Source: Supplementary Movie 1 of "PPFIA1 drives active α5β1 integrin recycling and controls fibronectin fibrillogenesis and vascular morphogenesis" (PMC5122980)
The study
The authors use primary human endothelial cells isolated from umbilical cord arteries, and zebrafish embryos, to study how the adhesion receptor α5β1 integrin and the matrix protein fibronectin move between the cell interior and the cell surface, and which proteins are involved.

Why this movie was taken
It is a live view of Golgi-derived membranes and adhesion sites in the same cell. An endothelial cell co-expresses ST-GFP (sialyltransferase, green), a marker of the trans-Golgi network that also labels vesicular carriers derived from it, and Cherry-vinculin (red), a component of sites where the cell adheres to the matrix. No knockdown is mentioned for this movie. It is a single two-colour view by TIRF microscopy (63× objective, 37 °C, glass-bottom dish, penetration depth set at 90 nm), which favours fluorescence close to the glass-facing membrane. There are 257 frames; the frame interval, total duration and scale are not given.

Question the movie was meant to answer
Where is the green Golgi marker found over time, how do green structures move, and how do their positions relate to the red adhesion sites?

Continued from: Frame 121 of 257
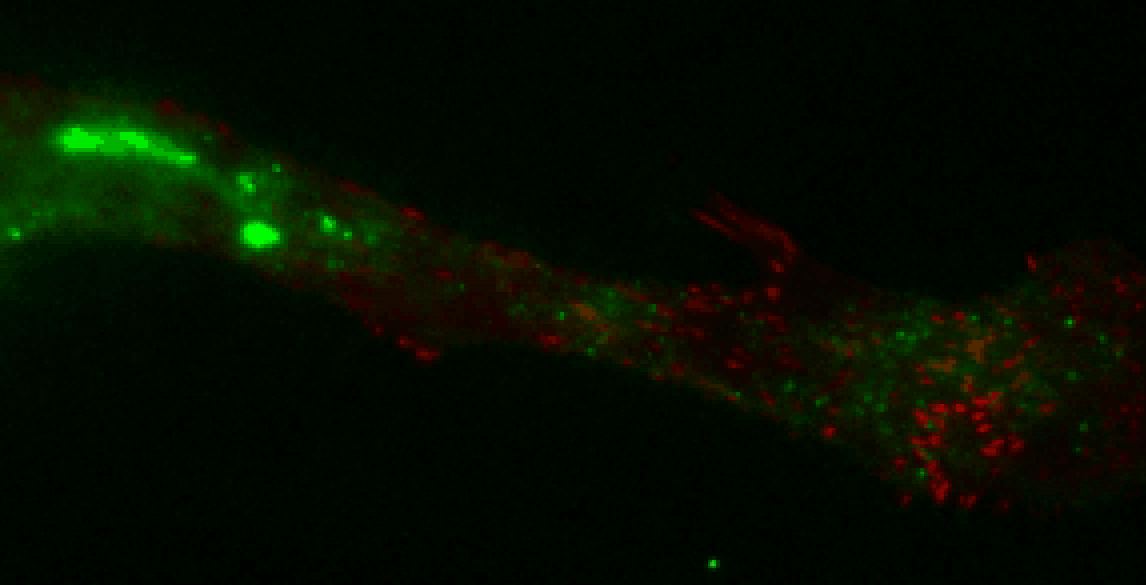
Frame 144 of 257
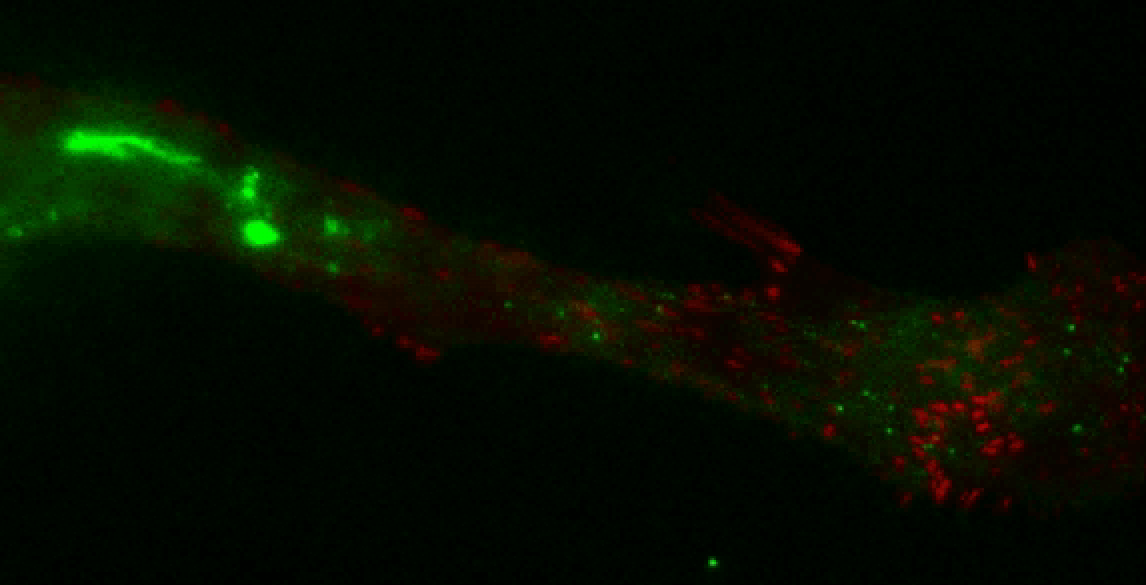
The cell gathers ST-GFP membranes between the Golgi and the large body. The pair there first dims, then within the last few frames becomes a brighter, beaded cluster reaching toward the large body. Carriers may be converging on this site, or a membrane may be swelling or tubulating; settling closer to the glass would look similar. A faint band from the Golgi tip persists through most of the interval, so my earlier reading that the tail had pulled back or broken up is now doubtful. The ribbon itself resolves into finer strands.

Smaller puncta near the margin and beside the large body come and go, while a brighter one beyond it stays, suggesting that mobile and held membranes coexist.

In the broad end, ST-GFP thins to fewer, sharper puncta among the adhesions, and some lamellar puncta persist. Fusion or departure from the TIRF field could explain the loss. The main vinculin adhesions hold, and the side-lobe streaks remain parallel, as expected under sustained tension.

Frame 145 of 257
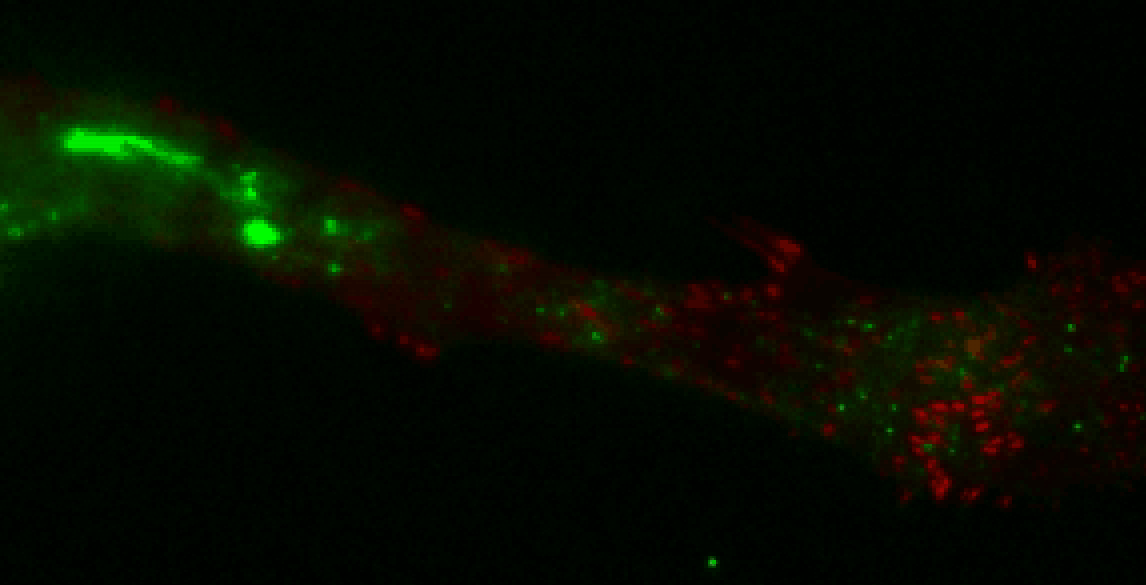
The Golgi and its neighbouring ST-GFP membranes keep their arrangement over this single-frame step. The beaded cluster beside the large body persists in place, so it was not a carrier caught passing for one frame. The faint band from the Golgi tip now runs more clearly to the cluster's base, so the cluster may sit on a thin tubule, or on the track along which membranes travel, though no membrane is seen moving along the band.

Midway along the extension, one fine punctum on the Golgi side of the group near the vinculin adhesions is lost as another appears closer to that group, while the brighter member stays. A carrier moving outward to join a paused one would do this, but so would separate membranes leaving and entering the TIRF field.

Several lamellar puncta and the large adhesions hold. Compared with the equally coarse frame 121, the side lobe has drawn in further: its vinculin streaks are shorter and brighter at the base than at the tip. The cell is probably reeling the lobe in along its tensed bundles, over the whole interval rather than within this step.

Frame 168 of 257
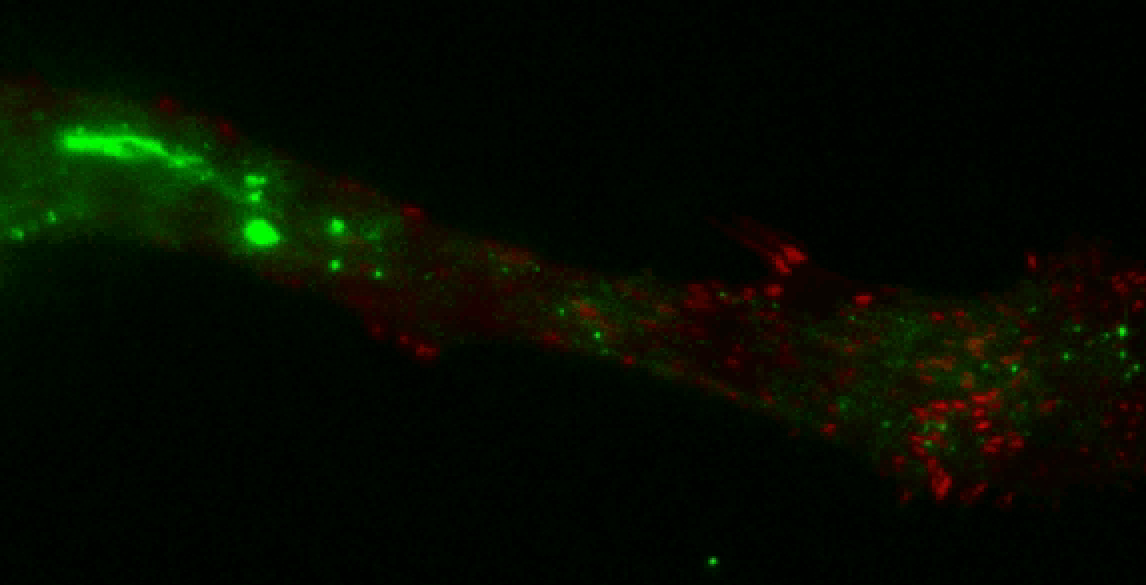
The cell's ST-GFP membranes switch between being held and becoming mobile. Two puncta on the Golgi side of the large adhesions stay nearly fixed for most of the interval, then fade or vanish within its last few frames, while fine puncta appear among those adhesions. Release and onward transport is possible, as is fusion or departure from the TIRF field. Puncta in the lamella become more numerous and one brightens, strengthening the case that membranes accumulate ahead of mature adhesions.

Near the Golgi, the beaded cluster resolves into a compact group while the faint band still leads to it, consistent with a lasting membrane station or tubule. A speck appears briefly at the ribbon tip and others beyond it, but no budding is resolved. Beyond the large body, small puncta come and go around two that stay.

Most adhesions hold. One vinculin spot on the margin beyond the side lobe brightens over the first several frames and then stays bright, and vinculin also concentrates at the base of the withdrawing lobe. Both are probably adhesions strengthening as they take over load.

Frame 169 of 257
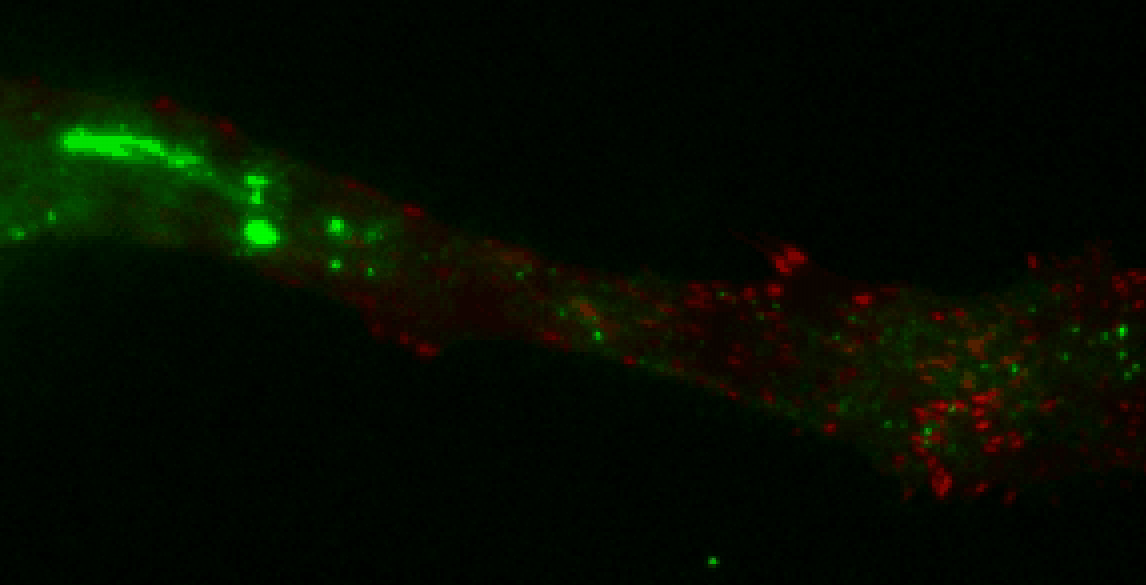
ST-GFP membranes probably make short moves among the large adhesions while the adhesions themselves stay fixed. Within the adhesion cluster, one of two neighbouring puncta is lost and another appears slightly farther out, directly against a row of vinculin spots; its companion remains and looks brighter. A carrier stepping up to the adhesion row would do this, but one membrane leaving the TIRF field as another enters would look the same. Contact with vinculin does not show fusion or cargo release. A nearby punctum on the Golgi side stays put and gains a faint neighbour, so held and changing membranes lie close together.

The Golgi ribbon, its faint band and the compact group beside the large body persist, supporting a lasting membrane station. The lamellar puncta largely hold, as does the vinculin spot on the margin beyond the side lobe, so that adhesion was not a passing flicker. Against the equally coarse frame 145, the side lobe has lost about half of what remained and its streaks end in a bright vinculin knob near the base, so retraction is nearly complete and load probably concentrates there.

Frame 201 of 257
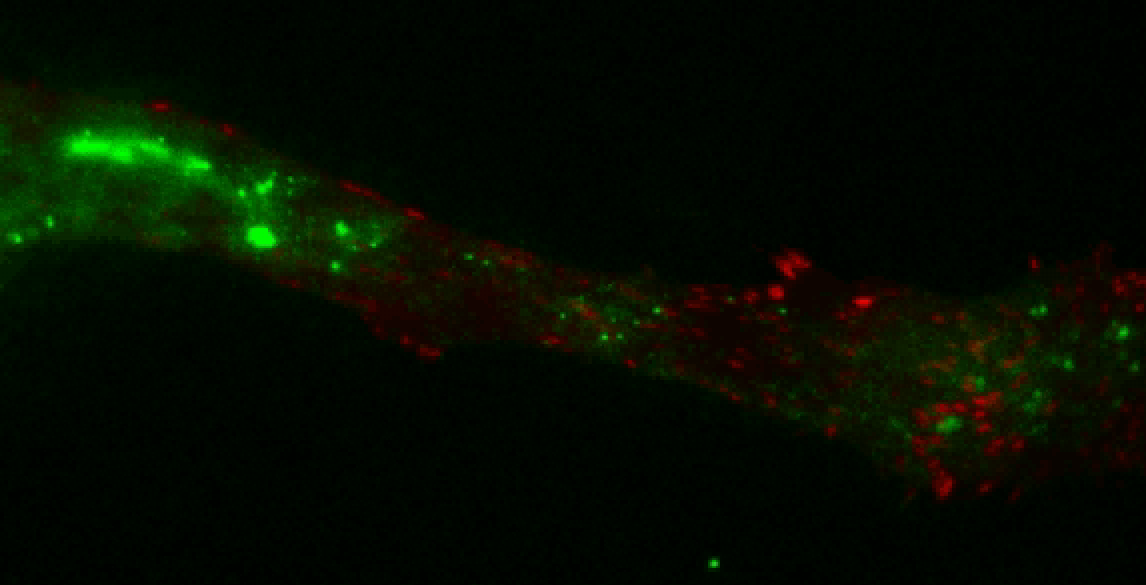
The ST-GFP membrane station between the Golgi and the large body turns over its contents. Its lower member fades first while the upper one stays; late in the interval a branched, beaded form appears there with fine specks around it. Carriers may be dispersing from this site or a tubule fragmenting, though no fission is resolved. The faint band still leads there, so the site lasts longer than its individual membranes. The Golgi's outer tip becomes a more distinct segment, perhaps linked to the ribbon by thinner membrane.

Midway along the extension, puncta repeatedly regroup, and new ones appear on the Golgi side by the end, compatible with continued traffic in either direction. In the broad end, sharp puncta give way to broader patches, including one enclosed by large adhesions. Membranes may be clustering there, but slight defocus could also broaden them, and delivery is not shown.

The side lobe withdraws to a short stub, leaving a compact, bright vinculin knob at its base, while the adhesion on the margin beyond it strengthens. The grip probably consolidates there as the lobe is lost. The streak on the margin facing the Golgi station brightens again, but it was equally clear around frames 97-113, so vinculin turnover or a small focus change explains it better than new growth.

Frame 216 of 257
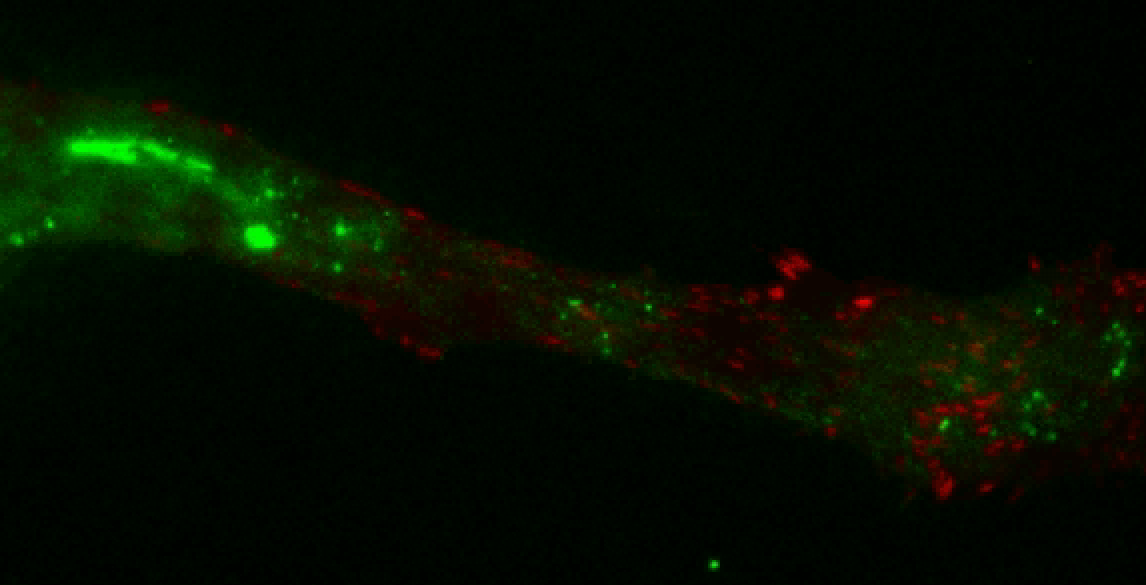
The ST-GFP membrane station between the Golgi and the large body keeps losing its contents. Its branched, beaded form shrinks in steps to one main punctum with fine specks around it, while the band from the Golgi tip becomes clearer and now reaches the large body itself. The two may therefore be joined by a thin tubule or lie along a shared track; no membrane is seen passing between them. The punctum below the neighbouring bright one beyond the large body dims, by losing membrane or rising from the glass.

In the broad end, the patches separate into discrete puncta early on. Some line up as a short chain in the lamella that persists with small rearrangements, and others gather beside the large adhesions. The patch enclosed by adhesions leaves a smaller punctum, so clusters there probably disperse, though better focus could contribute. Midway along the extension, puncta regroup within a few frames, and the Golgi-side pair is lost at once. Most adhesions hold, including the bright knob left by the side lobe and the re-brightened marginal streak, which persists without lengthening further.

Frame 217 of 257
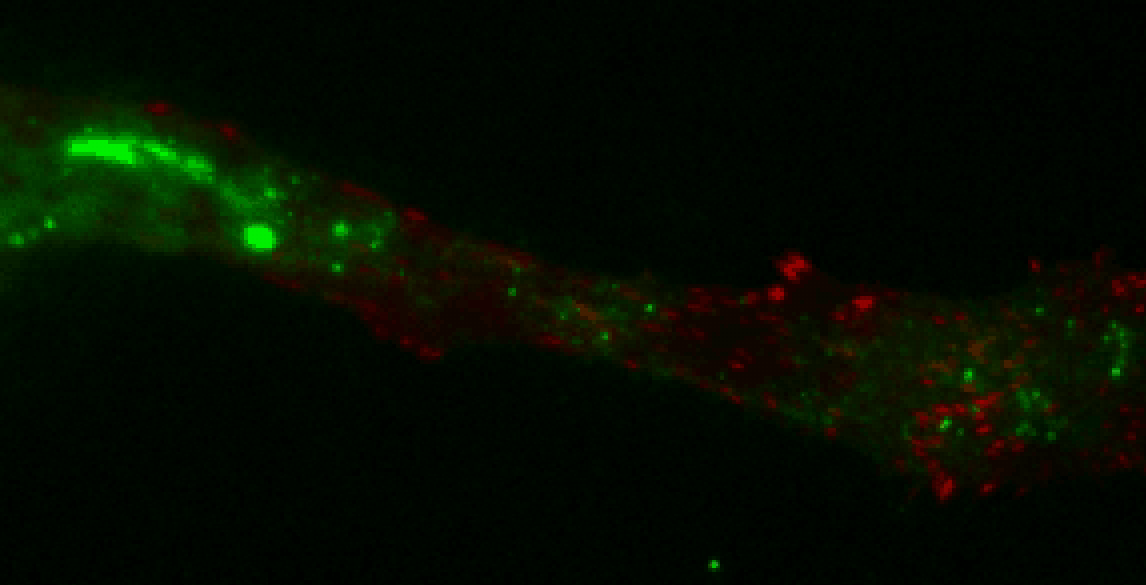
Midway along the extension, one ST-GFP membrane may have moved back toward the Golgi. A punctum near the vinculin adhesions fades from its place while another becomes distinct farther toward the Golgi, and two neighbours stay put. Dynein-driven return along a microtubule would do this, but the jump is long for one frame, so separate membranes leaving and entering the TIRF field are at least as likely.

In the broad end, a punctum brightens just on the inner side of the large adhesions, where only weak, patchy signal lay before. It is probably a membrane settling close to the glass or arriving from nearby; fusion is not shown. The punctum enclosed by adhesions persists, as does the lamellar chain, so some membranes remain held while others change.

The Golgi, its band to the large body and the station's main punctum persist, so that link is not a one-frame effect. The large adhesions and the knob left by the side lobe hold. The streak on the margin facing the Golgi station is weaker than in the equally coarse frame 193, so its vinculin has partly dispersed or moved slightly out of focus.

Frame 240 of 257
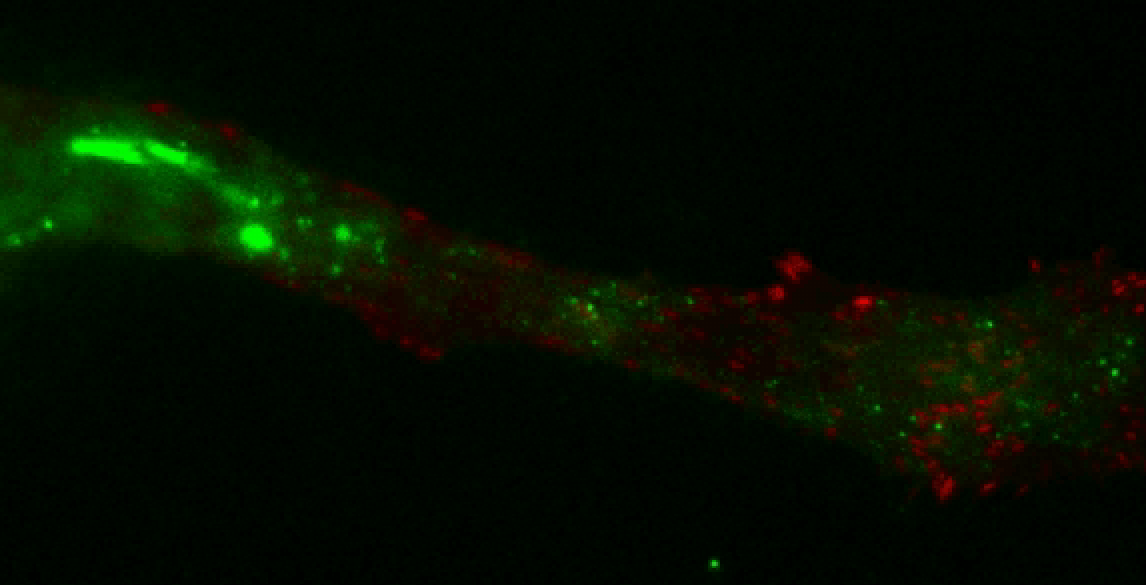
The cell carries an ST-GFP membrane outward through its lamella to a small grip site. From about frame 220, one punctum advances steadily away from the older adhesions for about eight frames, stops on a faint vinculin spot that was there before it came, stays some ten frames and disappears. Motor-driven transport followed by capture at an adhesion fits; the loss could be fusion or departure from the TIRF field. Near the opposite margin, a new punctum elongates and later appears as two: a carrier stretching and dividing, or two membranes passing.

The membrane station near the large body refills. Its main punctum first gives way to scattered specks, then a pair; later a bright punctum forms at the end of the band from the Golgi, which becomes more prominent. Membrane may be collecting at a tubule tip, but movement along the band and detachment are not resolved. The dimmed punctum beyond the large body brightens, then weakens again in place, more like a change in height than steady membrane loss.

In the broad end, the punctum on the inner side of the adhesions disappears early, the one enclosed by them shrinks, and the lamellar chain thins. Midway along the extension, puncta disperse and regroup beside vinculin spots. Most adhesions hold, outlasting most membrane visits.

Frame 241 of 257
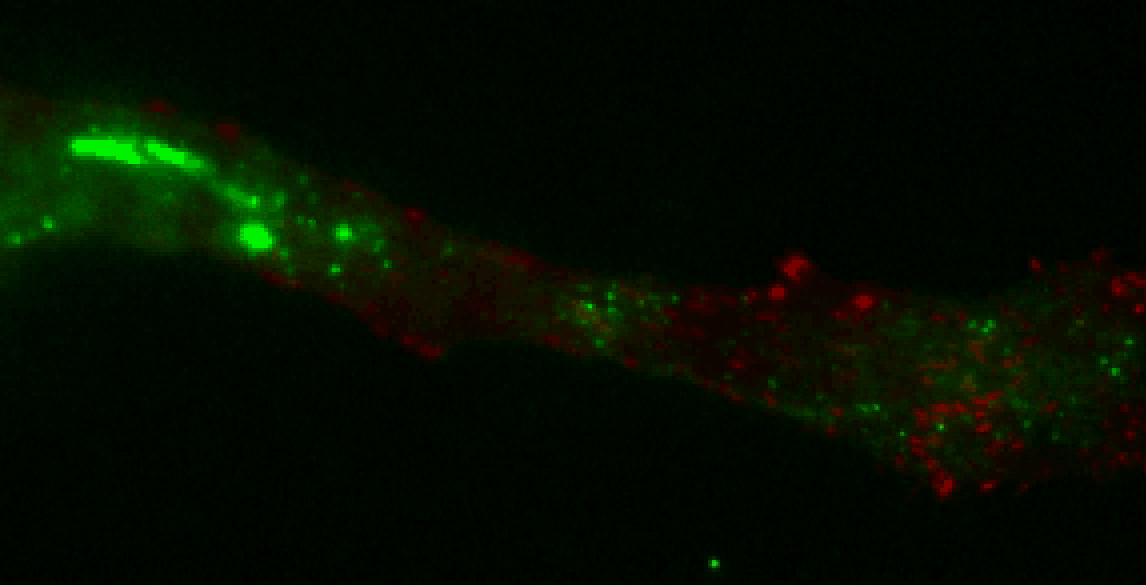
The ST-GFP membranes in the broad end mix held and changing puncta, while the grip sites beside them stay fixed. One punctum touching the Golgi-side end of the large adhesion row is lost, yet the one enclosed by the adhesions and another just outside them remain. The lost membrane may have fused, moved or left the TIRF field; no fusion is seen. Farther toward the Golgi, a steady punctum gains a close neighbour, perhaps a carrier that has paused beside it, although its approach is not resolved.

Near the opposite margin, the recently formed pair stays and now looks like three spots. This makes two membranes merely passing less likely and favours a local cluster or a tubule that is beading, though the coarser frame may exaggerate the separation.

The lamellar pair, the Golgi and its band to the membrane station all persist. Dimmer vinculin along the extension cannot be read as adhesion disassembly in this coarser frame.

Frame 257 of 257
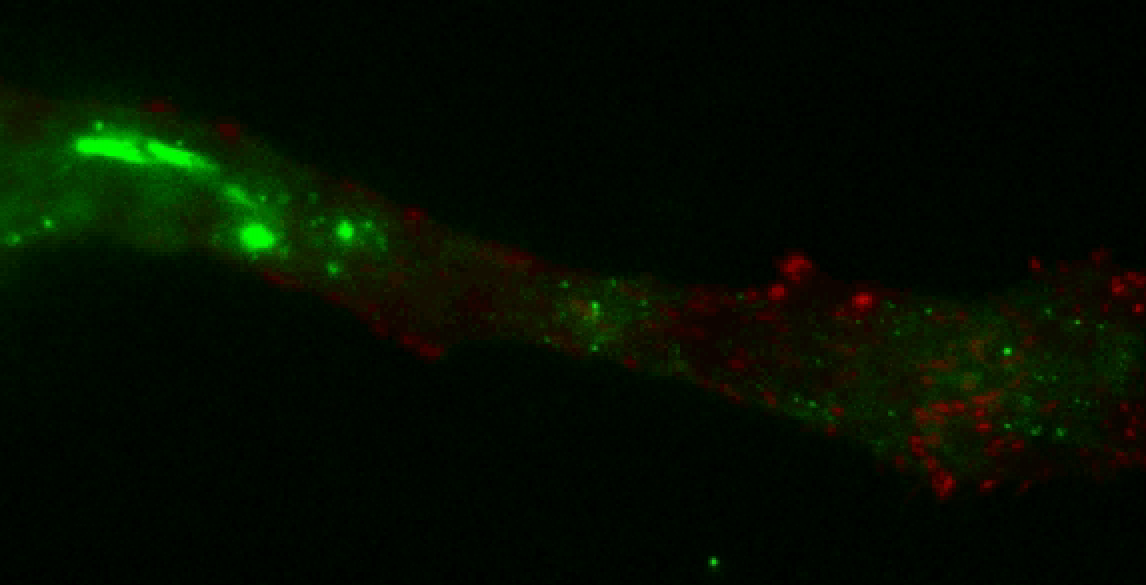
The cell ends the movie still moving ST-GFP membranes past nearly fixed grip sites. In the broad end, the punctum enclosed by adhesions and the lamellar pair fade midway. A bright punctum then appears among the upper adhesions, advances outward in successive steps over about four frames and stops. Its steady brightness and frame-by-frame progress make a motor-driven carrier the best reading, although a track is not labelled. Late on, several puncta line up just beyond the adhesion row; no fusion is seen. The cluster near the opposite margin is lost, so it was transient.

Near the Golgi, the punctum at the band's tip shrinks to specks and disappears, and the band shortens to a segment set apart from the ribbon. Release, retraction or lifting from the glass could explain this; no detachment is resolved. Midway along the extension, puncta gather tightly, then mostly disperse within a few frames.

The adhesions hold through this last stretch, although vinculin has dimmed since the start, as bleaching would cause. Over the movie, membranes repeatedly visit adhesion-rich regions, but integrin or fibronectin delivery remains an inference.

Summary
The cell combines long-lived grip sites with fast-changing membrane traffic. The Golgi stays beside the probable nucleus while ST-GFP puncta appear, pause, shift and vanish near it, along the extension and in the broad end. In other work, motors carry such membranes along microtubules; no microtubules are labelled here.

The broad end spreads as a thin lamella from the start, reaching nearly the field edge by frame 49. ST-GFP puncta lie scattered in it by 120–121, and its small vinculin spots brighten steadily from 49 onward, as maturing adhesions would. Meanwhile the side lobe withdraws: relative to frame 25 its area falls to about three quarters by 49, one third by 97, a tenth by 169 and a small stub by 217. A bright vinculin knob remains at its base. Over 24 frames, 80–92% of adhesions stay in place, and about half of those at 49 are still found at 241, when vinculin is dimmer overall.

Near the Golgi, membranes gather by 144, branch by 201, shrink by 216, refill by 240 and are largely lost by 257. The probable reason is continual membrane sorting and transport; budding and fusion are unresolved. Golgi haze around 60–110 is probably partly a focus shift.

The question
The movie answers this partly. ST-GFP is strongest in the Golgi ribbon and a nearby large body, with puncta along the extension and in the broad end. Most puncta are short-lived: only 9–30% of bright ones have a match at the same place 24 frames later. Some are held much longer, such as one midway along the extension that stays near vinculin for most of the movie.

Three outward moves are resolved. One runs along the extension to a row of vinculin spots (114–120), one crosses the lamella and stops for about ten frames on a small vinculin spot (220–237), and one steps outward through the upper adhesions (251–255). Straight, directed runs are more common than chance linking produces, but their overall direction is not clearly biased, and no carrier is followed from the Golgi to an adhesion. Individual arrivals at adhesions are therefore probable. Across the broad end, however, puncta lie no closer to adhesions than random positions would, so preferential targeting is not shown. Fusion and α5β1 integrin or fibronectin delivery are also not shown. In HeLa cells, secretion does concentrate beside focal adhesions (PMC6605799), so targeting is plausible, but fusion sites rather than puncta positions would have to be mapped.

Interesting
The side lobe retracts while the lamella advances, and vinculin strengthens both at the lobe's base and in the lamella as the older cluster dims. Competing protrusions may share limited membrane or actomyosin, with load concentrating on the remaining and newly formed adhesions. I am confident of the retraction and strengthening, not the cause. Vinculin tension sensors and local ROCK inhibition would test it.

ST-GFP puncta become clear in the lamella as its vinculin spots brighten. In other cells, newly made α5 integrin is delivered preferentially to protruding edges and promotes adhesion growth (PMC12671483). Whether these carriers do so here needs labelled α5 integrin with a fusion reporter.

The Golgi ribbon's end farthest from the extension shifts toward the broad end, well beyond the slight drift of the view, while its near end moves less, and the ribbon shows two main segments by 257. It may be compacting toward the protrusion, although part could have left the TIRF field. Confidence is moderate; three-dimensional imaging with a second Golgi marker and labelled nucleus and centrosome would help.

A membrane station repeatedly fills and empties beside the persistent large body (121–257). It could be a trans-Golgi exit site or a contact with a lysosome. Recurrence is fairly certain, identity is not. LAMP1 and microtubule labels, plus photoactivating Golgi ST, would test this.

